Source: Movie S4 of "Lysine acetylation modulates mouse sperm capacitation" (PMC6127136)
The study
The authors treat mouse sperm from the cauda epididymis with deacetylase inhibitors (iDACs: trichostatin A and nicotinamide), which raise protein lysine acetylation, and test what this does to events associated with capacitation, the maturation sperm need before they can fertilize.

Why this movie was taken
It is one of five calcium recordings with different treatments. Non-capacitated C57BL/6 sperm were loaded with the calcium dye Fluo3-AM and stuck to laminin-coated coverslips. Here they were first kept for 10 min in 30 µM sPKI, an inhibitor of the protein kinase PKA (label "+ sPKI"). Non-capacitating medium with iDACs was added about a minute after recording started, and the calcium ionophore A23187 (20 µM, "+ IONO") at the end as a vitality control. Single confocal view; colour shows dye signal, blue for lowest calcium to red for highest. Recorded at 3 frames per second; the printed clock runs from 0.0 to 539.1 s. No scale given.

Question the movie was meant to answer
With PKA inhibited, does calcium inside the sperm change after the iDACs are added, and how does any change compare with that after the ionophore?

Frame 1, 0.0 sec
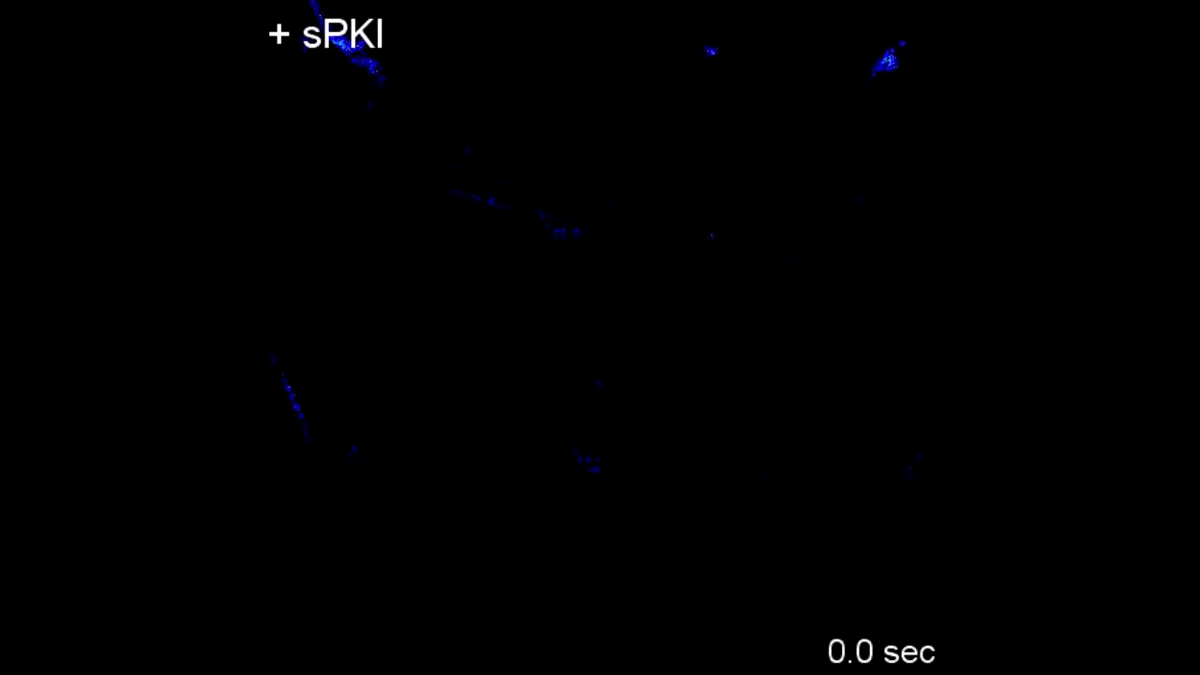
These mouse sperm hold their internal calcium low, as cells that have not capacitated should: Fluo3 is barely above background in most of them, at the bottom of the scale. From other work, resting sperm pump calcium out through the plasma membrane ATPase PMCA4, while CatSper channels in the tail's principal piece stay mostly closed. Capacitation normally begins when bicarbonate activates soluble adenylyl cyclase; cAMP then switches on PKA, and downstream changes in membrane potential and pH help open CatSper. Calcium entering the tail drives hyperactivated beating, and calcium in the head helps trigger acrosomal exocytosis.

Here sPKI should already be blocking PKA. The iDACs, still to come, will raise lysine acetylation, so a calcium rise would suggest that acetylation can act downstream of PKA or around it.

The faint signal lies mostly in short, broken lines, probably midpieces, where mitochondria are packed around the flagellum, with heads and the thin principal pieces largely undetected. A few cells near the edges of the field are brighter, including a compact one that is probably a head. These may have higher calcium, from damage for instance, or simply more dye, since Fluo3 brightness also depends on loading. Each cell therefore needs comparing with its own baseline.

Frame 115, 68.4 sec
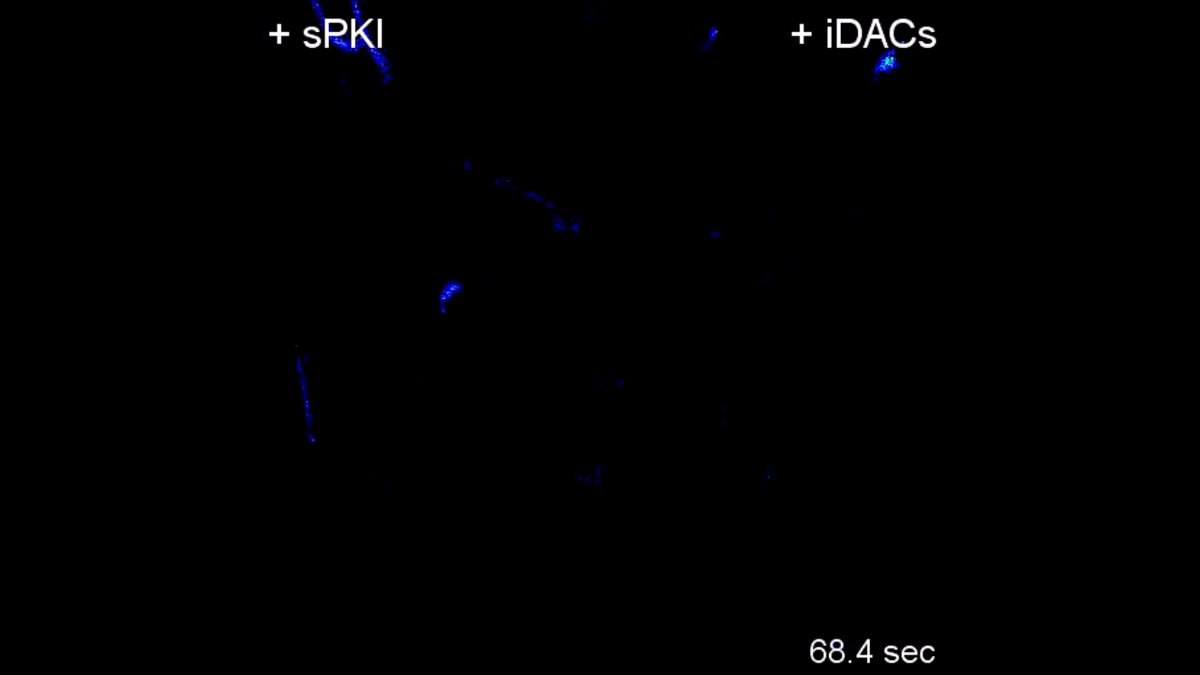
Most of these sperm still hold calcium at baseline about 14 seconds after the iDACs went in. The midpiece-like lines and the brighter compact head show no sustained rise beyond their earlier flicker, and the steady minute beforehand shows that calcium was not already climbing in the PKA-inhibited cells.

The exception is one curved, hooked body, the shape of a mouse sperm head, which was undetected until 67 s and then appears at full size and brightness within about a second. Its calcium may have jumped, but a loosely held cell carried in or tipped into the focal plane would look the same, and the abrupt arrival favours that. One cell cannot separate these, and if acetylation must build up as deacetylases are blocked, a response across the cells should take longer.

The long midpiece-like segment near one edge pivoted about one end, mostly before the iDACs, so that cell is only partly anchored. Its movement may be weak flagellar activity or passive drift.

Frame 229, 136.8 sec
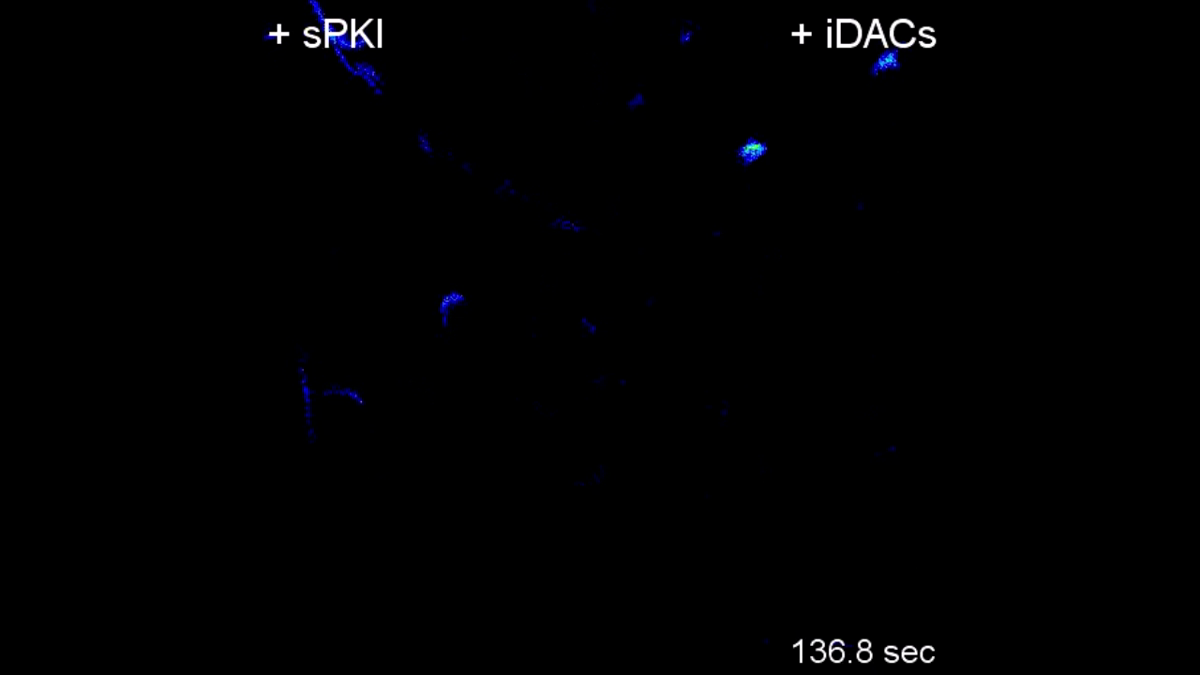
A little over eighty seconds into the iDACs, the attached sperm still show no shared calcium rise. The compact bright head and the long midpiece-like segment stay near their earlier Fluo3 levels, and the central midpiece fades at the end, probably by tilting out of the confocal plane. If acetylation can open a calcium entry route without PKA, it has not done so detectably yet.

The hooked head has kept a low, steady signal while turning slightly, so it is loosely held. With no further climb, its appearance looks more like arrival in focus than a growing calcium response, though a small step that then held remains possible.

Two more bodies have appeared: a dim curved segment beside the long midpiece, which then stayed dim, and, in the last second or two, a compact, head-sized body as bright as the brightest cell. Faint bodies come and go or shift elsewhere, so unattached sperm are probably drifting through. The bright newcomer may be one, already high in calcium, but a sudden rise in an unseen attached cell would look the same; whether it stays put will help.

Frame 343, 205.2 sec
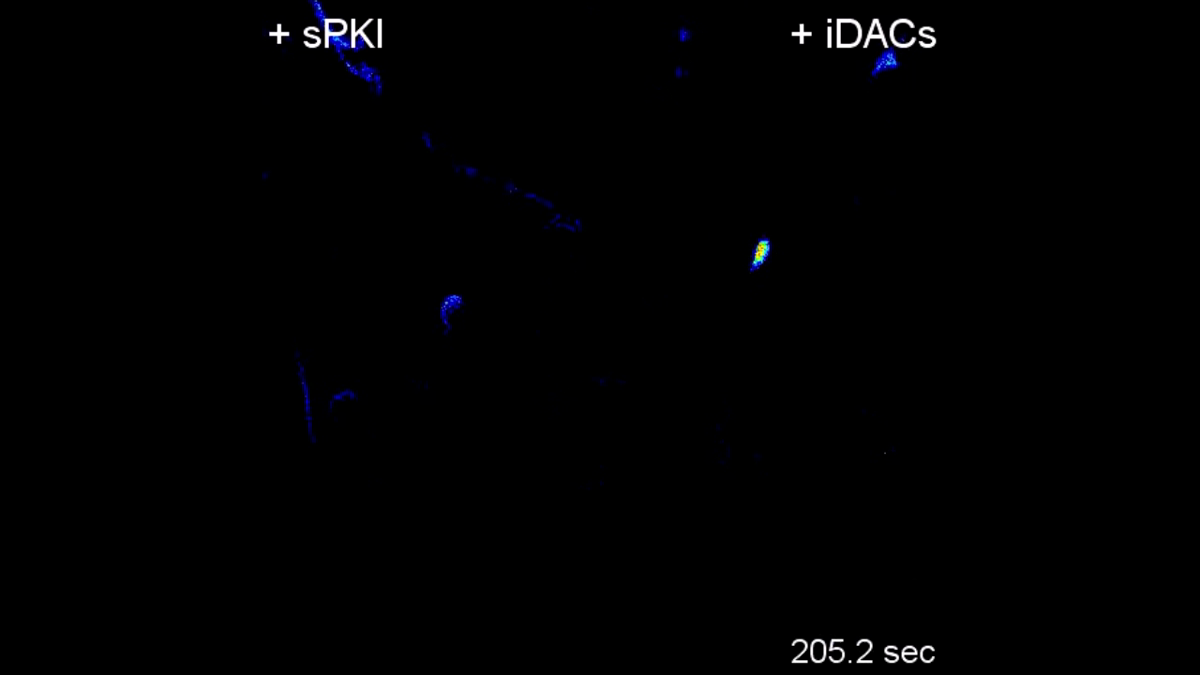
The attached sperm still show no shared calcium rise more than two minutes into the iDACs. The hooked head and long midpiece stay low, and the compact head near the edge is, if anything, slightly dimmer. The central midpiece reappears intermittently, at no more than its earlier dim level, which supports tilting in and out of focus. With PKA inhibited, deacetylase block is not detectably opening calcium entry in these cells.

The bright newcomer proves to be unattached: it travels several head lengths, backtracks briefly, then moves on more slowly, by drift or weak flagellar push. Its Fluo3 signal steps up within about ten seconds, from mid-scale to near the top, and stays high. Over the same step its broad outline becomes narrow, as if a flat mouse sperm head had rolled edge-on. That would put more dye-filled depth within the optical section, so rotation may explain the brightening. A real calcium rise in this one cell, from injury or iDACs, remains possible, but it is not a population response.

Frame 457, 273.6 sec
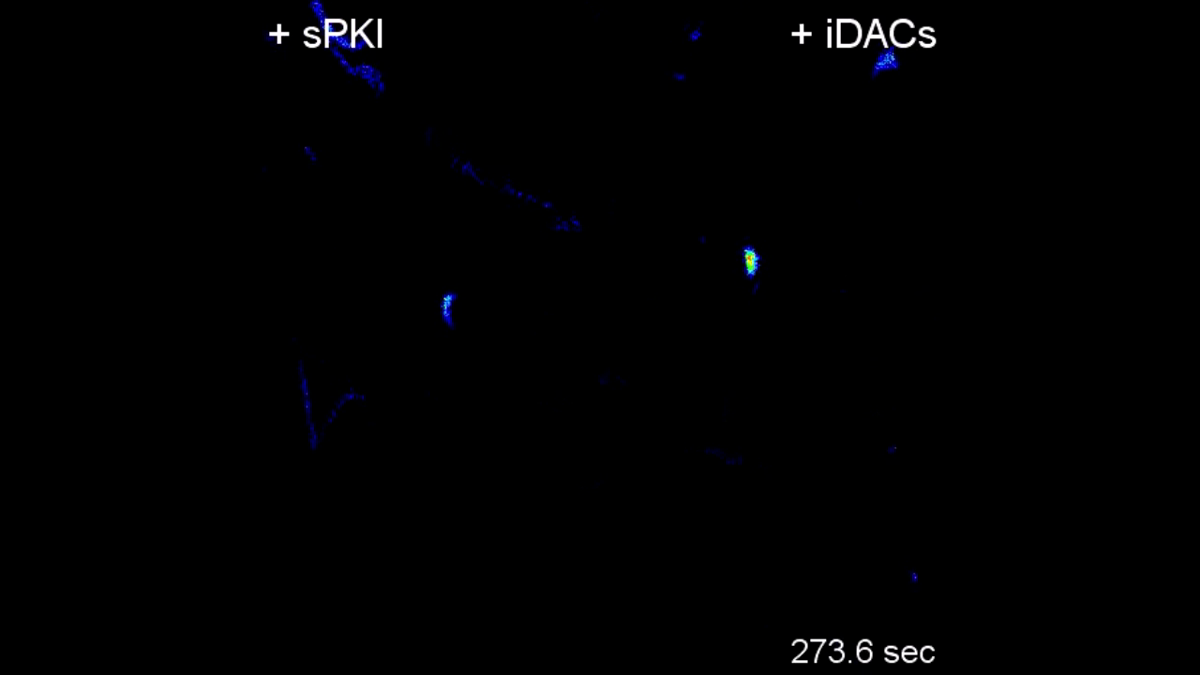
About three and a half minutes into the iDACs, most attached sperm still hold their calcium at baseline. The long midpiece and the compact head near the edge stay close to their earlier Fluo3 levels, and most of the central midpiece, now visible throughout, only flickers. Its far end, seen only in traces before, becomes a small, persistent patch from about 240 s; one dim patch could be settling into focus or the start of a slow rise. With PKA inhibited, blocking deacetylases still produces no shared calcium rise.

The hooked head is dimmest while it lies broad and flat. It brightens as it narrows at about 248 s, then dims as it broadens and recovers as it narrows again by the end. Brightness and outline changing together again favour a flat head rolling edge-on, which strengthens that reading of the bright newcomer's earlier step, although a small calcium rise in this head is not excluded.

The newcomer now stays nearly in place and slowly swivels, so it has probably become loosely tethered. Its signal remains near the top of the scale without a clear decline. That could mean calcium it cannot clear, as in a damaged cell, or simply heavy dye loading viewed edge-on.

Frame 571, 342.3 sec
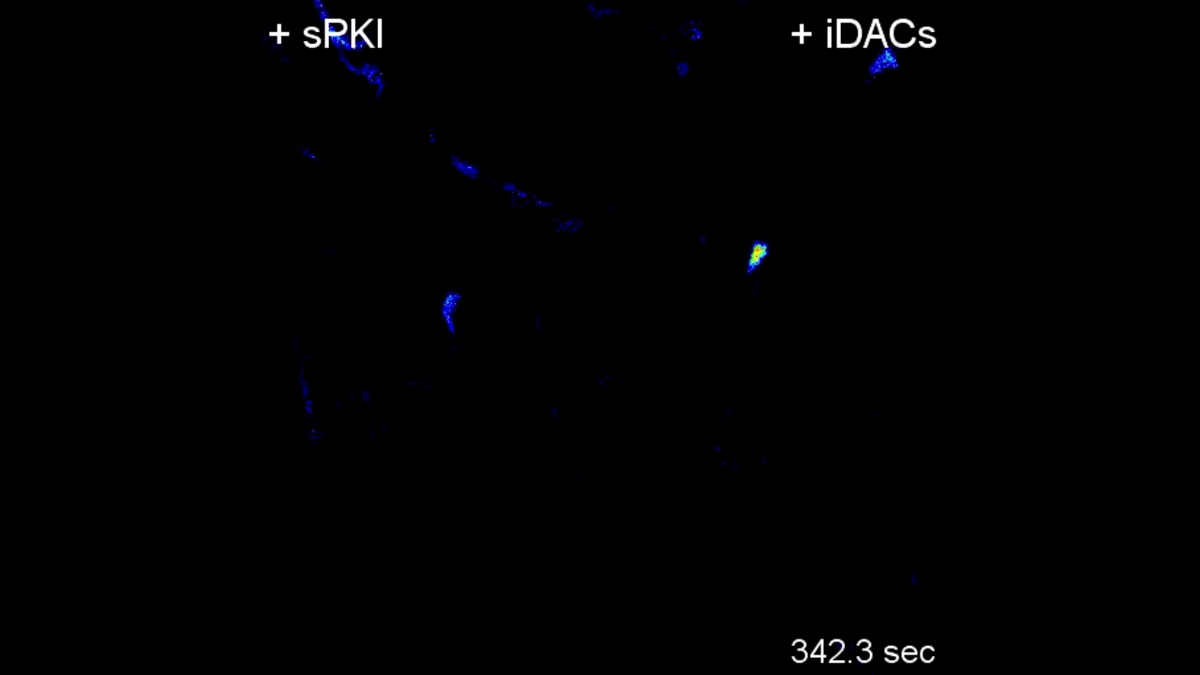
Nearly five minutes into the iDACs, most of these PKA-inhibited sperm still keep calcium low. The compact head near the edge shows no sustained Fluo3 change, most of the central midpiece stays at its earlier level, and the long midpiece and its curved neighbour fade and break up at the end, probably by tilting out of the optical section. A slow acetylation effect has now had more time, so the absence of a shared rise counts more strongly against a calcium entry route that bypasses PKA.

One cell departs from this. The patch at the far end of the central midpiece brightens steadily, several-fold over the interval, and fills out to the size of a head without narrowing. Rolling edge-on would not do that; slow settling into focus could, but so could a gradual calcium rise in this one sperm.

Low calcium does not mean every cell is still. One small, dim body shifts back and forth by about a head length while its close neighbour barely moves, which fits a tethered cell with weak flagellar beating better than bulk flow, though passive swinging remains possible. The bright newcomer keeps swivelling with its signal steadily near the top of the scale.

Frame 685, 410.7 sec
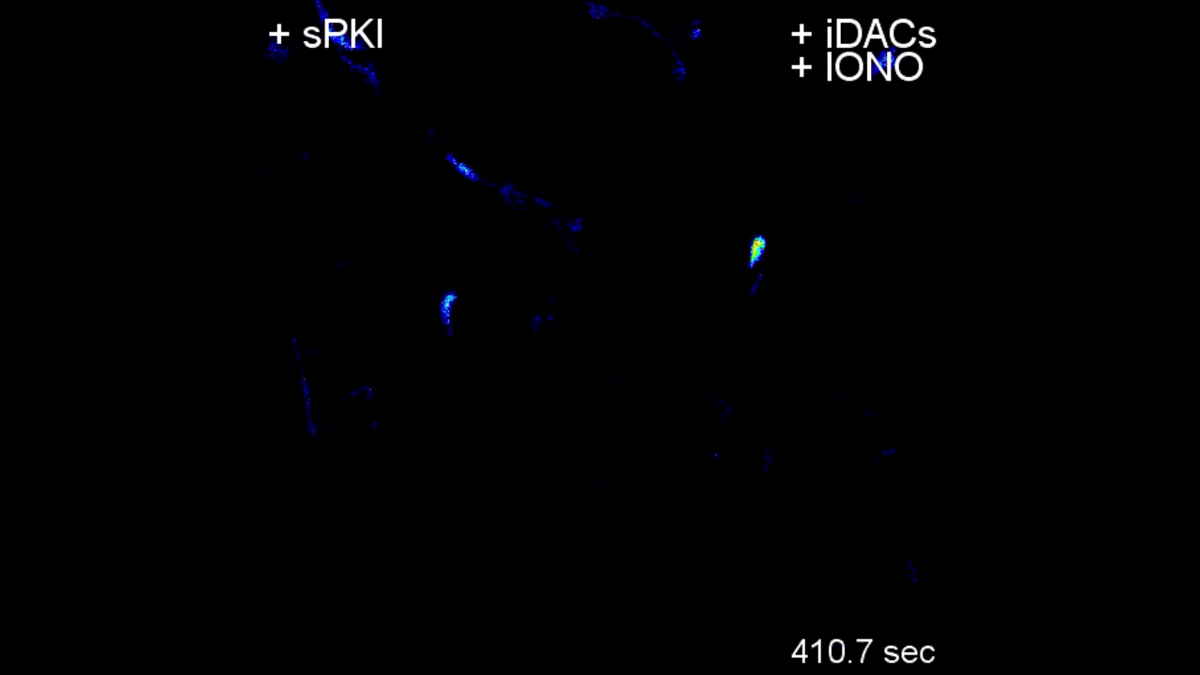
The iDAC-only period ends, after nearly six minutes, with calcium still near baseline in most of these PKA-inhibited sperm. The edge head shows no sustained Fluo3 rise, and the long midpiece is a continuous line again at its usual dim level, which supports the earlier tilting explanation.

A23187 has just been added, about six seconds ago. It carries calcium across membranes in exchange for protons, bypassing CatSper and PKA, but no strong shared rise has appeared yet, perhaps because it is still mixing in. The head at the far end of the central group is brighter again, but its climb has been smooth since long before the ionophore and shows no step at the addition. Its outline has not narrowed, so a slow calcium rise or gradual settling into focus explains it better than rolling. The hooked head is only slightly brighter.

A thin curved segment now links the dim body that had been shifting to another at the field edge, so they probably belong to one sperm whose midpiece settled into focus before ionophore. The bright newcomer keeps its high signal. A faint narrow stub has appeared below it, either its midpiece or a second cell.

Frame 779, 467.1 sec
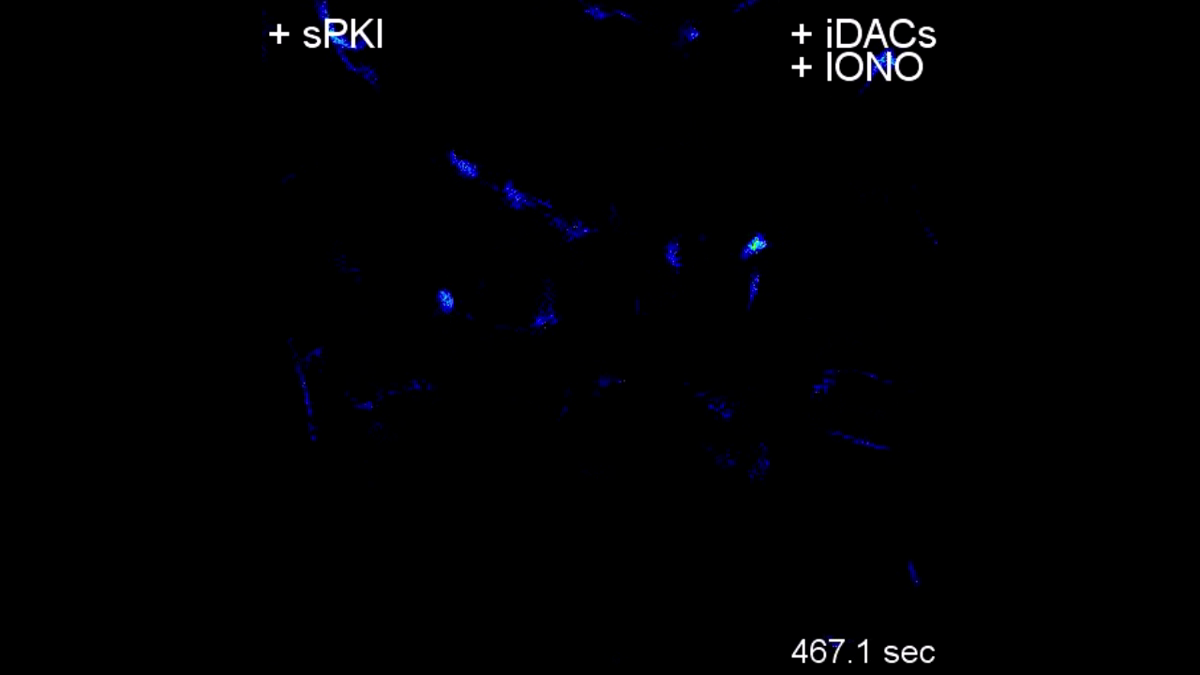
The PKA-inhibited sperm are now showing a shared calcium rise, about a minute after A23187. Midpiece-like lines and head-sized bodies that were near or below detection emerge across the field, a few by about 20 seconds and most in the last 20, roughly doubling the area with detectable Fluo3, though most cells stay near the bottom of the scale. This contrasts with nearly six minutes of iDACs and shows that the dye in these cells could still report entry. The slow onset probably reflects mixing, ionophore partitioning into membranes, and pumps resisting the influx. A focal shift could contribute, but would less easily reveal so many scattered cells while the long midpiece stays visible at its usual level.

The bright newcomer dims from about 450 s, almost vanishes, then returns at a lower level within ten seconds, so its head probably tilted out of the section. The narrow stub below it brightens steadily and does not dim with it, so it may be a second sperm's head seen edge-on rather than the newcomer's midpiece. The hooked head mainly changes orientation, without a sustained rise. The "central midpiece" now shows three broad bodies joined by thin segments, so it probably includes heads of more than one sperm.

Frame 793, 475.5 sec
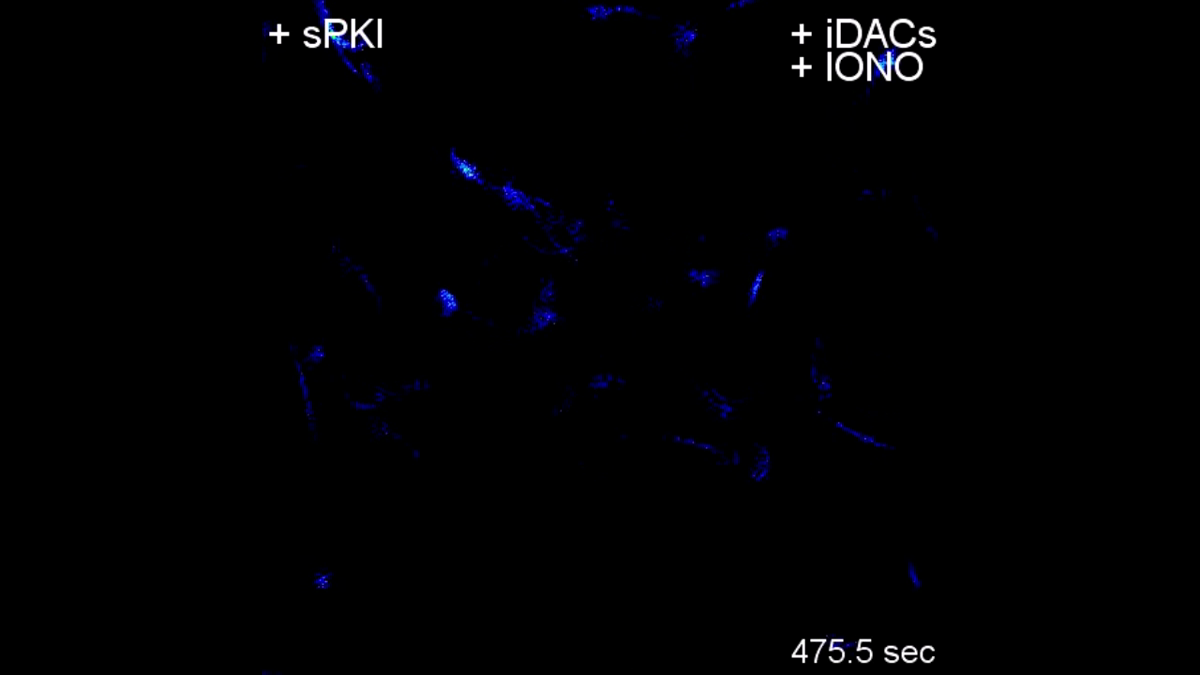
The calcium rise under A23187 is still growing: the area with detectable Fluo3 increases by about a quarter in eight seconds, although most of these PKA-inhibited sperm remain near the bottom of the scale. Heads already in view keep brightening in place, so the increase is not only cells entering focus. A thin midpiece becomes visible beside one head, and an isolated, compact, probably head-sized body appears in a formerly empty area and persists; either could be entering focus as well as gaining calcium. The low signal per cell may mean that PMCA4 still counters the influx, or that ionophore is still reaching the membranes.

The end head of the central group brightens as it narrows, then dims within about three seconds, so this flicker is probably rolling rather than a calcium spike. The bright newcomer's head fades and shifts away over about six seconds. The narrow body below it stays in place and keeps brightening, so it is probably a separate sperm's head lying edge-on, and the newcomer is leaving the section rather than clearing calcium.

One curved midpiece swings to a new direction within about two seconds and then stays there. In other work, 20 µM A23187 stops mouse sperm while it is present (PMC5024339); this could be residual flagellar bending or passive pivoting.

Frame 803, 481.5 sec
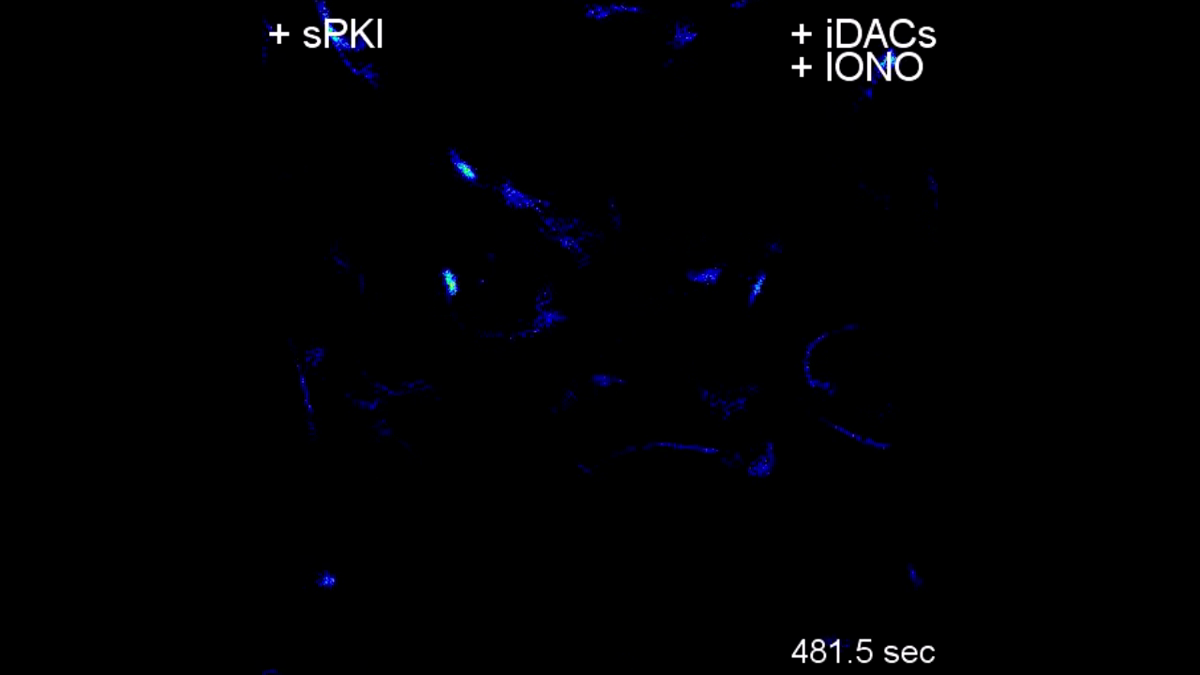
Calcium keeps climbing in these PKA-inhibited sperm about 75 seconds into A23187: the area with detectable Fluo3 grows by about another quarter in six seconds, and heads that hold their place gain signal, while a few others dim or drop out. The strongest gain is in the hooked head, now the bright head nearest the central group. It narrows first, then shifts about half a head length and brightens to mid-scale within roughly three seconds. A flat head rolling edge-on probably explains much of this, although added calcium entry could contribute. The central group's end head also brightens, but only at the end.

One flagellum goes from a short segment to a long arc running toward its head within about a second, then stays largely visible. That is probably too abrupt for gradual calcium loading and better fits settling into the optical section. The midpiece running from the central group's lower head toward the hooked head lies close to that head at about 478 s and has swung away by 480 s, and another midpiece resolves from a broken line into a tight curve. If this is real bending, some cells still have ATP and working dynein, so the ionophore has not immobilized them all; passive tilting remains possible.

